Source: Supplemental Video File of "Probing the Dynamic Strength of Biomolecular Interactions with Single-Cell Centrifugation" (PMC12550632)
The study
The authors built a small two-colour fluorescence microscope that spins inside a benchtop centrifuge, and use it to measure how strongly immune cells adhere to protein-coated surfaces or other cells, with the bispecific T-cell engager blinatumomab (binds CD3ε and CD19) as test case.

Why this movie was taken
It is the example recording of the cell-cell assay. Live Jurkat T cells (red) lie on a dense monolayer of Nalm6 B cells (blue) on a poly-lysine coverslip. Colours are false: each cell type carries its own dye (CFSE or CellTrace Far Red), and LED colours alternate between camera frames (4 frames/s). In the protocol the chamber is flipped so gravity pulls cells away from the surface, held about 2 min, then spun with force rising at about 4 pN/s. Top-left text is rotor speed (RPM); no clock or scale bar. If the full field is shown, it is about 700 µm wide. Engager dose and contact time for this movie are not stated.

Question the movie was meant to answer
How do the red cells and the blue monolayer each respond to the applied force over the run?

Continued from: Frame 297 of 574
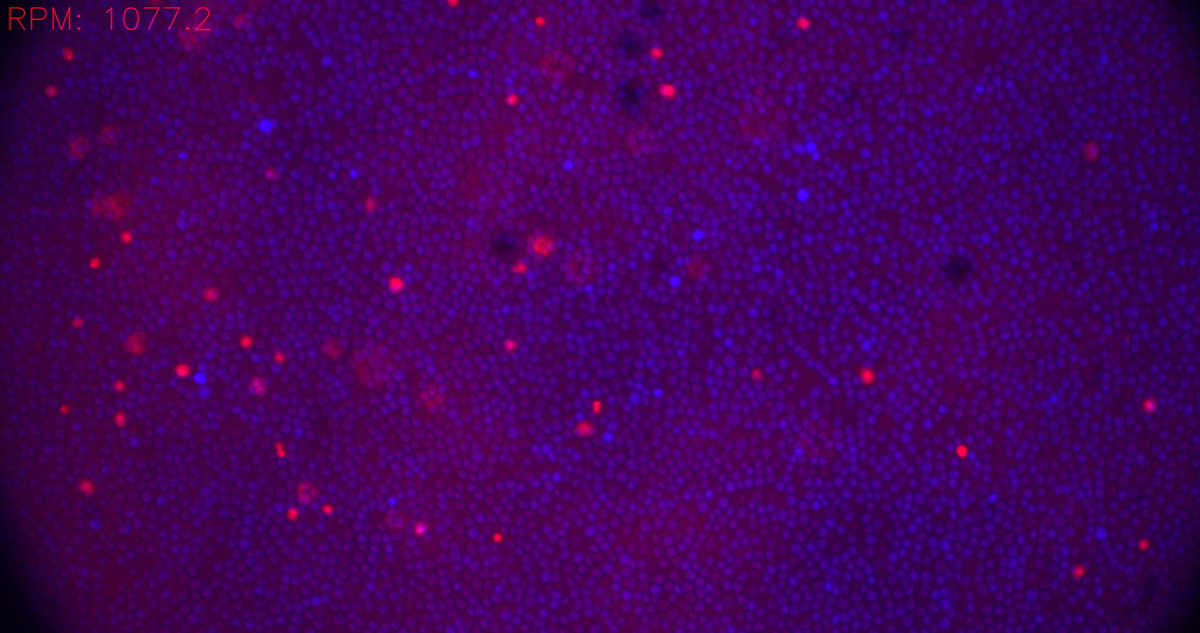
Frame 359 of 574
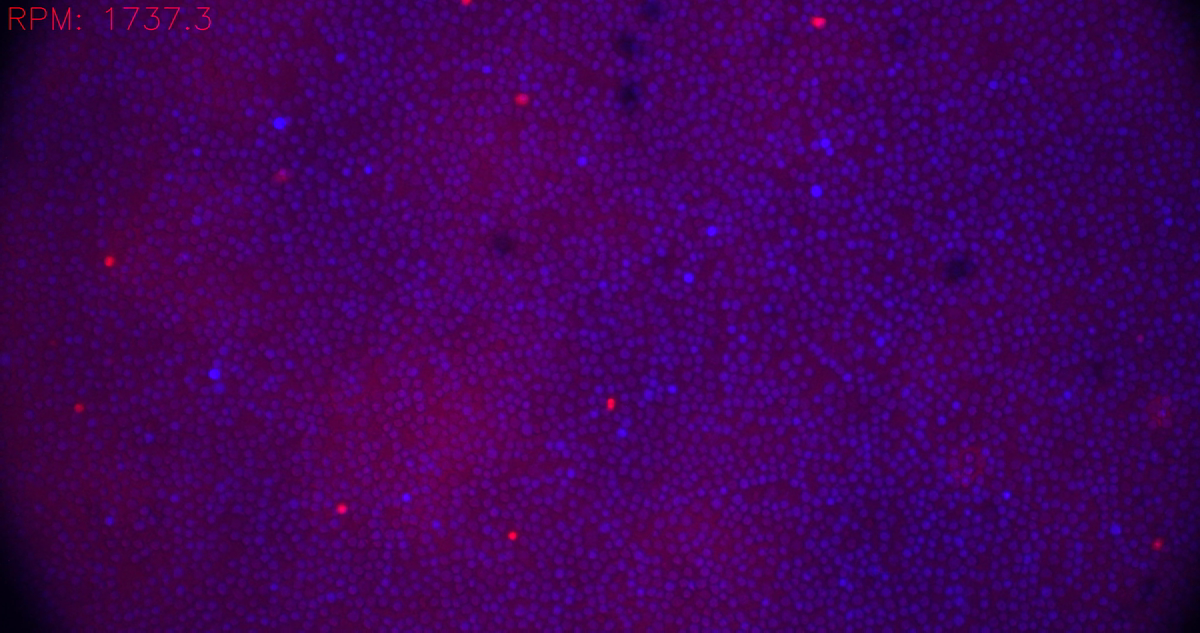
The T–B contacts have thinned to a strongly held tail: load rises about 2.6-fold, to perhaps 100–200 pN per cell, and roughly four-fifths of the focused T cells leave. Most losses come early, by about 1,340 RPM. After that, departures are sparse despite the rising pull, leaving about ten T cells. Most survivors look small, so they feel less force. Many also sit over dark spaces between Nalm6 cells rather than squarely on one, so they may grip several B cells from the side, or the poly-lysine glass itself. Many load-sharing bridges remain possible for the rest.

Slow yielding is now clearer. One isolated T cell stays sharp to about 1,340 RPM, becomes a halo, and is still faintly visible in place at 1,737. A close pair softens, then fades over a similar span. Free cells should sink away almost at once, so membrane tethers remain likely. A large diffuse glow that appears and drifts is probably released T cells gathered far below.

The Nalm6 lawn is almost unchanged, but a handful of cells, well under 1%, now blur and leave. One goes just above a straight row of Nalm6 cells and leaves a dark space, so the weakest lawn attachments are starting to fail too.

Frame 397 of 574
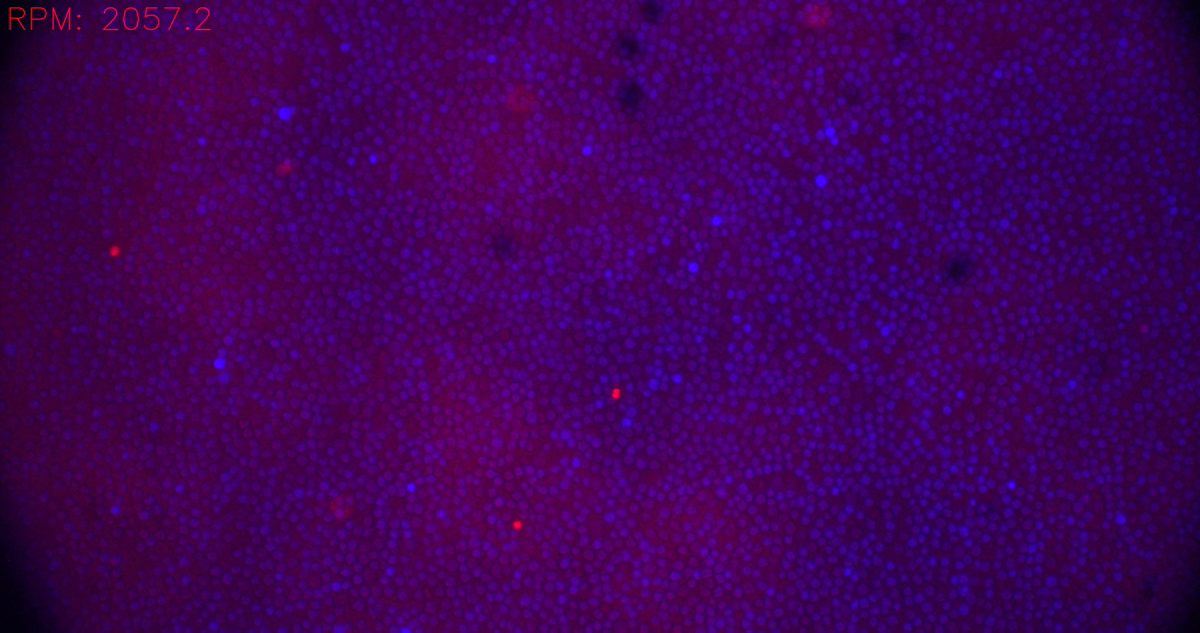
The strongly held tail of T cells is now yielding too: load rises about 1.4-fold, to perhaps 140–280 pN per cell, and only three T cells remain clearly sharp. Their holds are therefore strong but mostly finite. Several stand over dark spaces between Nalm6 cells, so contact with several cell sides or with the poly-lysine glass could explain them as well as many blinatumomab bridges.

Most of the failures are gradual. Two T cells on the upper side soften early and widen over several seconds, and a third follows late. Single membrane tethers usually resist only tens of piconewtons (about 35–45 pN to extrude in neutrophils, PMC8230032), so such slow descent probably needs several tethers or viscous membrane flow. The three new halos are offset from their original lawn neighbours in the same direction, perhaps because the pull is slightly oblique. A T cell softened earlier barely widens, so its descent seems stalled. Two others leave completely, one vanishing between closely spaced views, and the older halos disappear.

The Nalm6 lawn loses perhaps ten more cells, still under half a percent, so nearly all poly-lysine anchorage outlasts the T-cell contacts.

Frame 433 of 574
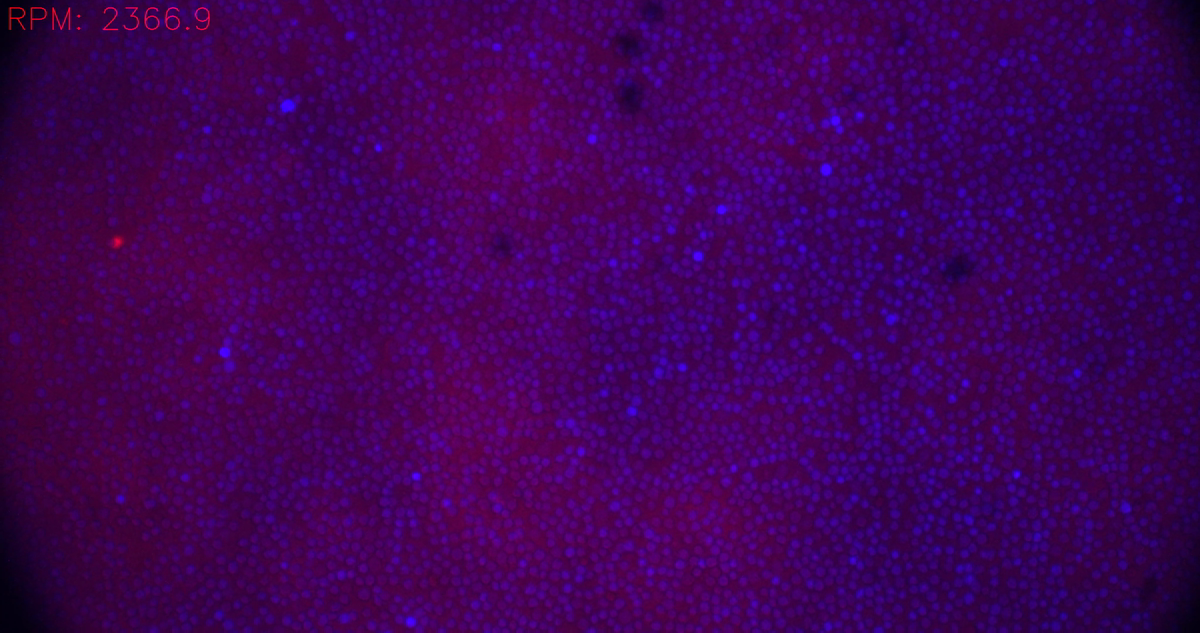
The last strong T-cell holds are failing: load rises about 1.3-fold, to perhaps 190–370 pN per cell, and one in-focus T cell remains. The central two-lobed T cell, possibly a pair, is sharp at 2,118 RPM, a faint halo at 2,169, and gone soon after, a collapse of a second or so. The lower T cell yields more slowly: it is sharp to about 2,270 RPM, softens by 2,300, becomes a halo just past 2,321 and is absent by about 2,345. Each leaves a dark space where it stood, and the central one's space was dark before the spin, so these two may have been wedged between Nalm6 cells, perhaps touching the poly-lysine glass, rather than held by one T–B contact.

The lifted T cells also let go, most by about 2,270 RPM. The stalled one on the upper side keeps its place to 2,321 RPM, then widens and fades, so its restraint, probably one or more membrane tethers, was finite.

The Nalm6 lawn now loses cells visibly. Roughly 1% leave, scattered across the field, most blurring first and many leaving dark spaces with no cell beneath. No T cell is in focus next to them, so their own weight breaks their hold on glass and neighbours.

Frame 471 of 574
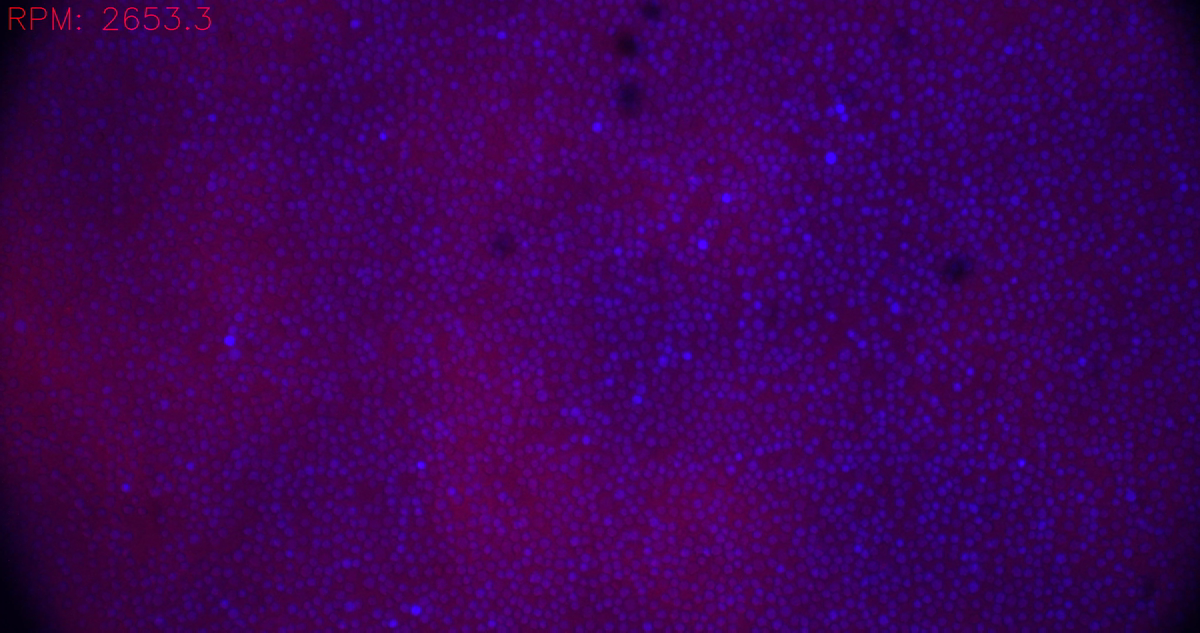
The last T-cell hold in view has failed, and the lawn is losing cells more clearly, as load rises about a quarter, to perhaps 240-460 pN per cell. The surviving T cell is compact to about 2,415 RPM, then widens into a halo over the next four frames, about 2 s, before it is gone near 2,455. It therefore lifted first and was released later, confirming the softening suspected earlier and suggesting a tether or the stepwise loss of many bonds.

Almost together with it, a large bright Nalm6 cell on the upper side bulges, blurs for one frame near 2,430 RPM and is gone. It lies well over 100 µm from that T cell, so it was not pulled off with it. It went out of focus like a lifting cell, which argues against dye loss through rupture. Dimmer Nalm6 cells show where it had been, so it was probably sitting on the lawn and let go of other B cells rather than of glass.

Elsewhere about another 1% of the Nalm6 lawn leaves. A straight row of B cells loses members from its middle, and several of the spaces left are dark, so some B–glass attachments fail too. The other bright Nalm6 cells keep their relative positions, and most of the lawn outlasts the T-cell contacts.

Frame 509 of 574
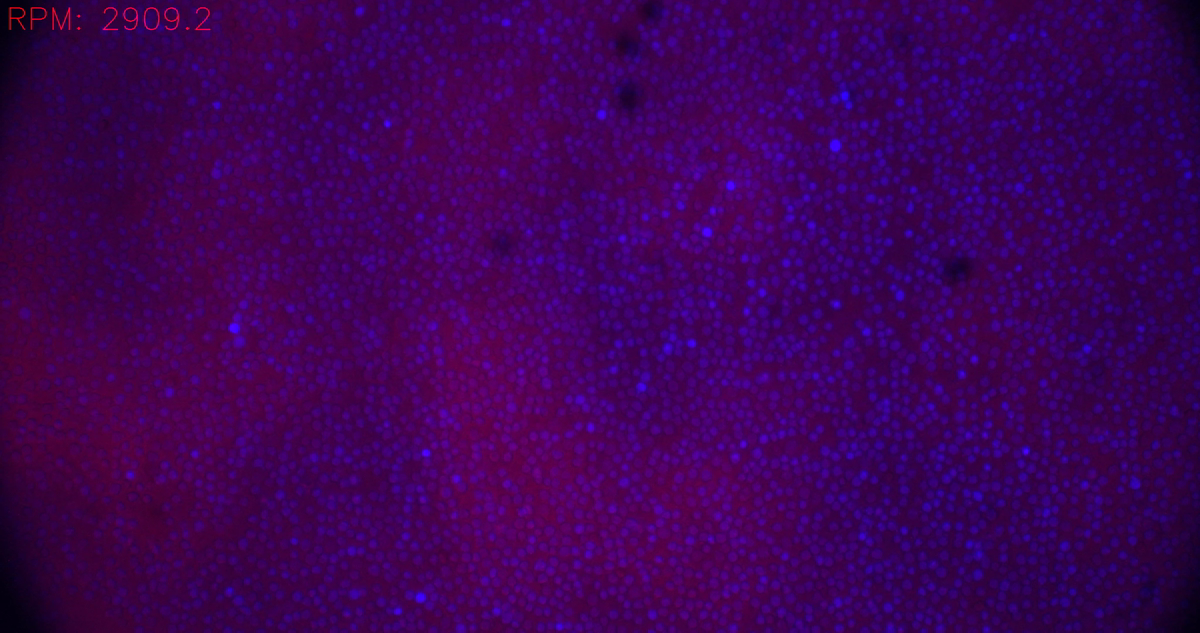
The system now tests only the Nalm6 lawn, and the weakest part of its anchorage is giving way. Load rises about another fifth, to perhaps 290–550 pN for a T-cell-sized cell. About another 1% of the Nalm6 cells leave. A patch of neighbouring cells blurs and goes, opening a dark gap several cells wide, and the straight row of B cells breaks down further. The loss of Nalm6 cells in the last interval was therefore part of a slow, continuing attrition, not a single isolated event.

With no T cells in focus, each Nalm6 cell probably bears only its own buoyant weight, plus whatever its neighbours transmit. Adjacent losses suggest that a leaving cell may drag on, or stop supporting, the next one, although cells crowded out of good contact with the glass would also go together. Most Nalm6 cells keep their place, probably because poly-lysine spreads the load over many electrostatic contacts across the footprint.

The diffuse T-cell dye changes shape only slowly, as expected for released cells gathered far below. Nothing visibly reattaches to the lawn.

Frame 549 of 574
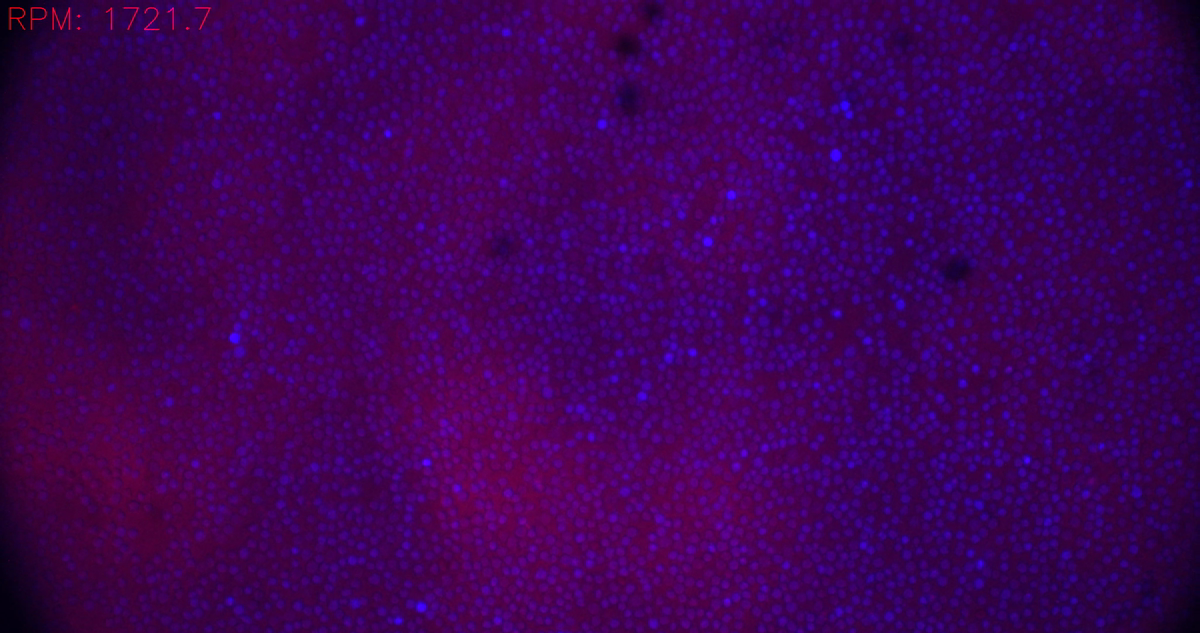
The Nalm6 lawn has passed its heaviest test and is now being unloaded, thinned but largely in place. Rotor speed peaks near 3,020 RPM, only about 8% more load than before (perhaps 310–590 pN for a T-cell-sized cell). It then falls to 1,722 RPM, about a third of the peak pull. About another 1% of the Nalm6 cells go around the peak and early in the fall, and the dark gaps opened earlier stay empty. In all, only a few per cent of the lawn has been lost since the spin began. The peak is therefore only a lower limit on the strength of most B–glass attachments, whereas every T-cell contact in view failed below it.

The whole lawn shifts one way as speed rises and back as it falls, supporting the earlier reading of apparatus flexing rather than cell migration.

No T cell clearly returns to the lawn. The remaining load still points away from it, and the released cells' diffuse dye merely gathers into somewhat denser patches, probably because the sunken cells shift far below as the rotor slows.

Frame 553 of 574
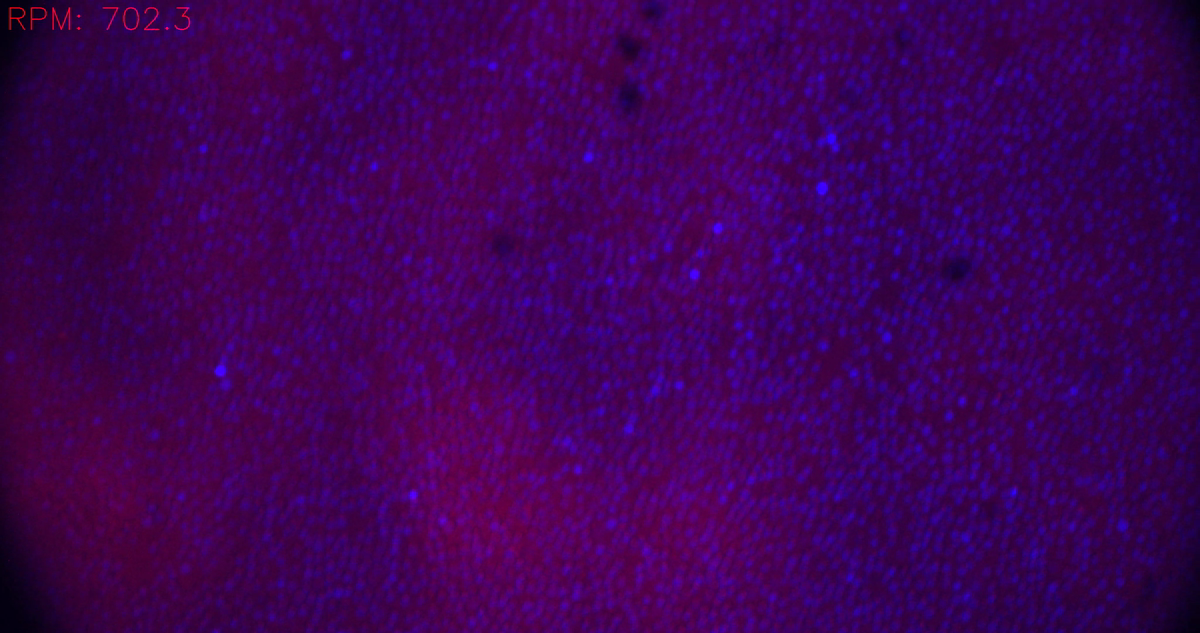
What remains of the Nalm6 lawn comes through most of its unloading still anchored. Rotor speed falls from 1,722 to 702 RPM, cutting the pull about sixfold to perhaps 17-32 pN for a T-cell-sized cell. Bright Nalm6 cells keep their spacing, and the gaps opened near peak load neither widen nor close, so attrition stops being visible once the load drops. This fits poly-lysine anchorage shared over many electrostatic contacts.

Dimmer Nalm6 cells look stretched along the lawn's common drift. This is probably motion blur, because the lawn moves fastest as the stretching appears; a shape response to falling force would not need to follow that direction. The lawn's drift was also fastest at roughly 700–1,000 RPM on the way up, so the quickening here belongs to how the apparatus flexes with speed, not to the cells.

No T cell clearly returns. At 702 RPM many T–B contacts had been breaking on the way up, but lost contacts cannot re-form while released cells are still driven away from the lawn. Their diffuse dye barely changes.

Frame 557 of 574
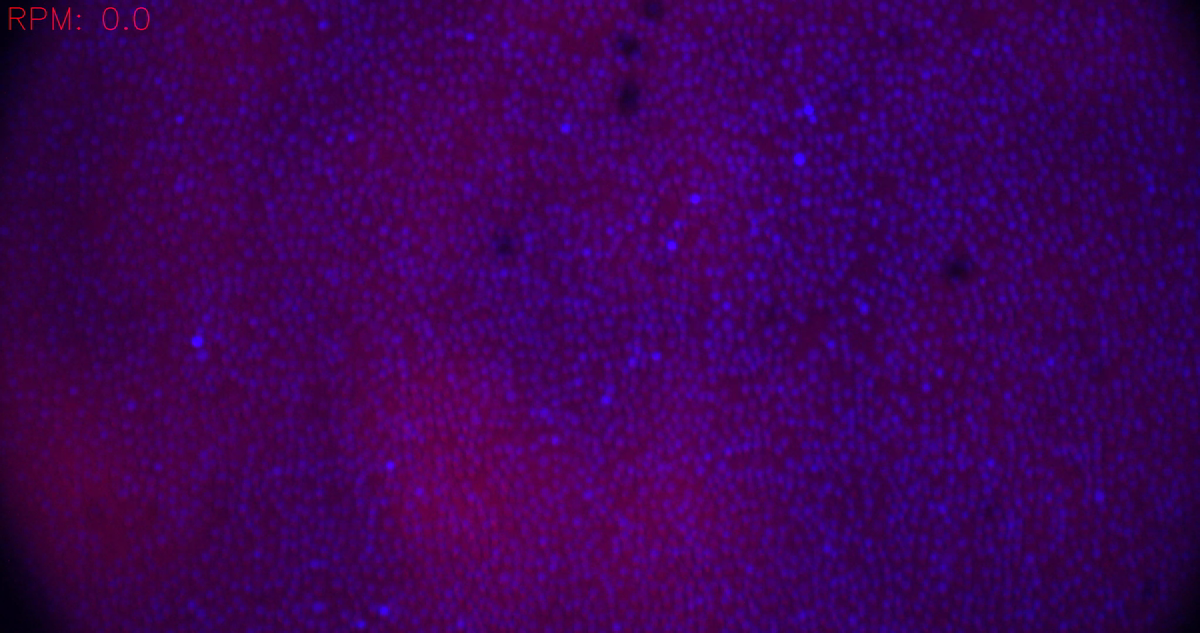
The Nalm6 lawn has survived the full force cycle with small losses: as the rotor slows from 702 RPM to rest, the remaining pull of perhaps 17-32 pN per T-cell-sized cell falls to gravity alone, about a piconewton or less. Bright Nalm6 cells keep their spacing and no new gap opens, so most poly-lysine anchorage outlasts both loading and unloading.

The stretched Nalm6 cells become rounder as the drift dies away, though at the first 0 RPM frame many dim cells are still slightly elongated. Before that, their stretch axis flips together as the lawn's drift changes direction, which confirms motion blur rather than cells deforming and recovering. The drift also reversed during loading, near 1,200 RPM, so the reversal is a property of the spinning apparatus rather than a response of the lawn.

No discrete T cell clearly returns. Fine specks in the T-cell channel between Nalm6 cells appear briefly during the drift, and probably reflect dye bleed-through in displaced colour frames. The diffuse dye of the released T cells remains much the same, so they probably stay far below, out of contact and unable to re-form bridges.

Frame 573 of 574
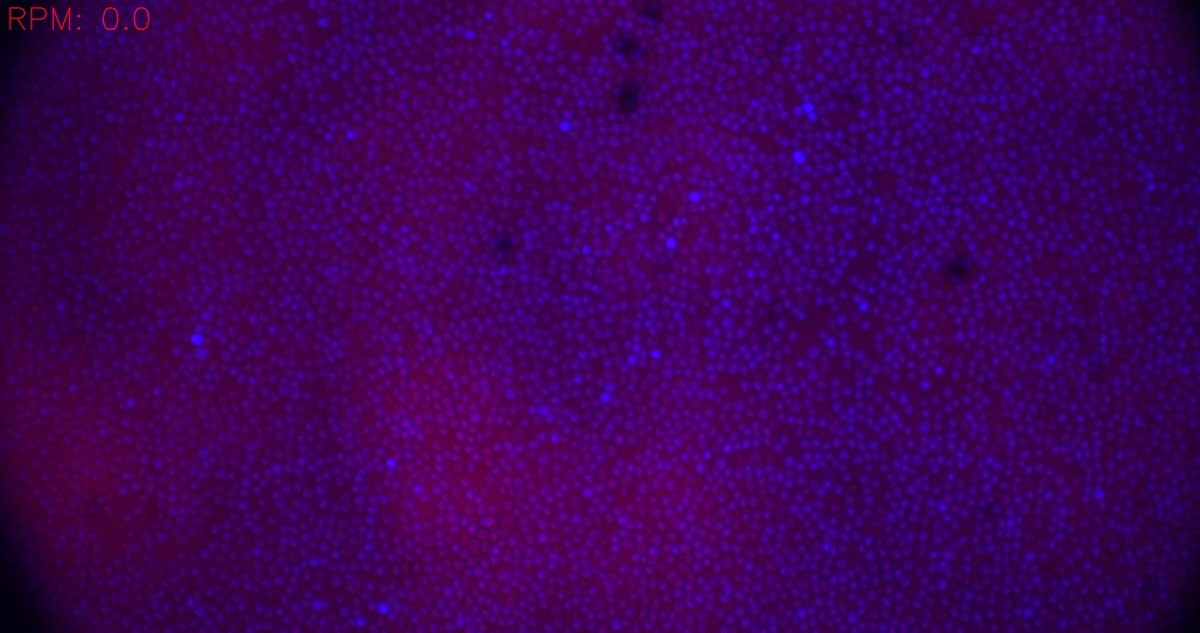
The Nalm6 lawn is at rest and still anchored, with only gravity pulling on it. Over about 8 s at 0 RPM, its cells keep their neighbours and the gaps opened under high load neither widen nor refill, so no delayed detachment is visible. The Nalm6 cells also keep their dye, which suggests that most membranes survived the run, although dye retention does not test function. The dim cells are still slightly stretched at the start and become round within about a second, so motion blur remains the best explanation.

No T cell comes back into focus, and the diffuse T-cell dye barely changes, as expected if gravity keeps released cells below the inverted lawn. Over the run, T-cell contacts failed across a broad range of loads, while only a few per cent of the Nalm6 cells let go, mostly at the highest loads. The strongest T-cell holds overlap the weakest lawn holds, and several of those T cells stood between Nalm6 cells. This movie alone cannot apportion T-cell holding strength between blinatumomab bridges, native adhesion and contact with glass; that needs engager-free controls.

